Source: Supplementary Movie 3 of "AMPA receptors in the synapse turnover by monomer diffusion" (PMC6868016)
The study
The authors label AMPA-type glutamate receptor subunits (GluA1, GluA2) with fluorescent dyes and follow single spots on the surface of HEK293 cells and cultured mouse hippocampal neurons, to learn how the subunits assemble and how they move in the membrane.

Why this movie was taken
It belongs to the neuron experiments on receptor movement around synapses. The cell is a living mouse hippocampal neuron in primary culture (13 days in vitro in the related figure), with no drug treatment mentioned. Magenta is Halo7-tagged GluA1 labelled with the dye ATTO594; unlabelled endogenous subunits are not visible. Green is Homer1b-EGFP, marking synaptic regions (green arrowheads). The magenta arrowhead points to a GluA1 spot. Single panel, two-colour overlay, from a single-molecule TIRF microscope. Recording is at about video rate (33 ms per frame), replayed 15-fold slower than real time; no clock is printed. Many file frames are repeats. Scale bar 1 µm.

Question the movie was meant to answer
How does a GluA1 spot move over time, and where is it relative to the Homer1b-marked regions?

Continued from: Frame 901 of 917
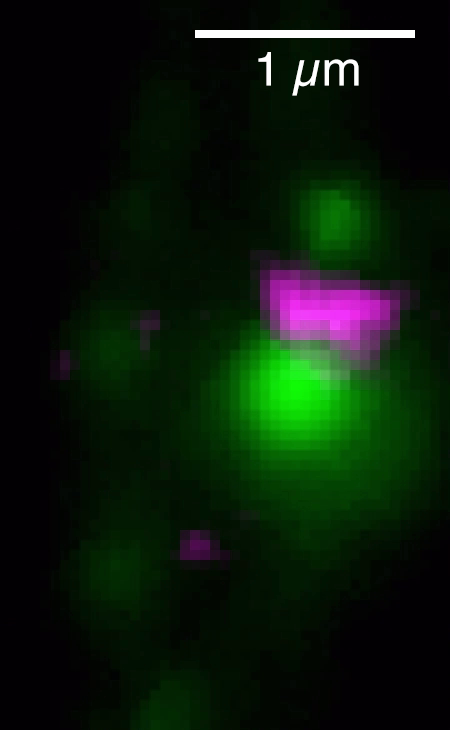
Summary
A neuron sets the strength of an excitatory synapse partly by exchanging AMPA receptors between synaptic and extrasynaptic membrane. In other work, receptors diffuse laterally and are slowed where TARPs bind PSD-95; Homer marks a deeper layer of the same density [PMC4990544]. Here one GluA1 spot starts about 0.7 µm from the brightest Homer1b cluster, in a first exposure that is held on screen; 40 new exposures follow, about 1.3 s. The receptor reaches that cluster's edge by about 0.2 s, dimming for one exposure on the way, then moves around its rim. It enters the region labelled "on Homer" at about 0.43 s. For roughly 0.7 s it moves in and out along one side, its centre 0.1–0.27 µm from the cluster centre. It steps out at about 1.1 s, returns in the next exposure, and ends at 1.3 s between two clusters. Single steps are similar before, during and after the stay (typically 0.08–0.1 µm, or roughly 0.06–0.08 µm² per second), but outside it the receptor keeps spreading with time, whereas during the stay its displacement levels off near 0.1 µm. That fits lateral diffusion with loose, reversible confinement.

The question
The movie answers partly. It shows a GluA1 spot changing position between exposures and visiting one Homer1b-marked region from outside: extrasynaptic at frame 91, at the edge by 289, labelled "on Homer" from 415 through 757, outside at 775, overlapping again at 793–811, and outside at 901. The visit was temporary and mobile, without stable immobilisation. Reversals argue against steady directed transport. No other marked region was clearly visited. One short track cannot establish the diffusion mode, a typical dwell time or PSD-95 binding, and blur comparable to a synapse's width leaves "synaptic" versus "perisynaptic" uncertain. The label does not follow distance alone: the receptor lay within about 0.2 µm without it at 325–343 and 793–811. The Homer1b picture is the same in every exposure, so it cannot report movement or focus changes of the synapse itself. The title card speaks of a spine, but no membrane outline shows one, and movement in height is hidden.

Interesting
The receptor bounces inside a small area while on Homer (415–757): steps tend to reverse, and its positions scatter only about 0.07 µm around their mean. In simulated free diffusion at 0.06 µm² per second, about one track in ten stays this near the cluster, and fewer than one in a hundred scatters so little. Confinement is therefore fairly likely, though the time window was chosen by the label, and errors from the changing spot shape could hide slower true motion. Dye-labelled receptors stably held in synapses in other work move more than ten times slower, near 0.003 µm² per second [PMC5779237], so firm binding is not the obvious reading. The positions average about 0.15 µm to the side facing the smaller cluster. An off-centre nanodomain could cause this, but so could a colour-alignment offset. Tests: bead registration, super-resolution PSD-95 imaging and many tracks compared with simulated diffusion.

The receptor leaves and returns within one exposure, about 33 ms (775–793), suggesting a permeable border that permits rapid exchange. Re-entry is moderately certain; loose trapping as its cause is less so. Tests: dwell and return times across many receptors, with and without disruption of TARP–PSD-95 binding.

GluA1 fluorescence dims and recovers in single exposures (253–289, 649–667). Beneath this, the spot becomes about 2.5 times stronger at 235, stays mostly well above its first level during the visit, and weakens after 775. Dye blinking or a change in membrane height probably explains the dips. The lasting rise could mean a second labelled subunit, in the same or a nearby receptor, or membrane lying closer to the coverslip; confidence is low, also because the display saturates. Tests: photobleaching-step counts, sparser labelling, shorter exposures and two-colour GluA1 tracking.

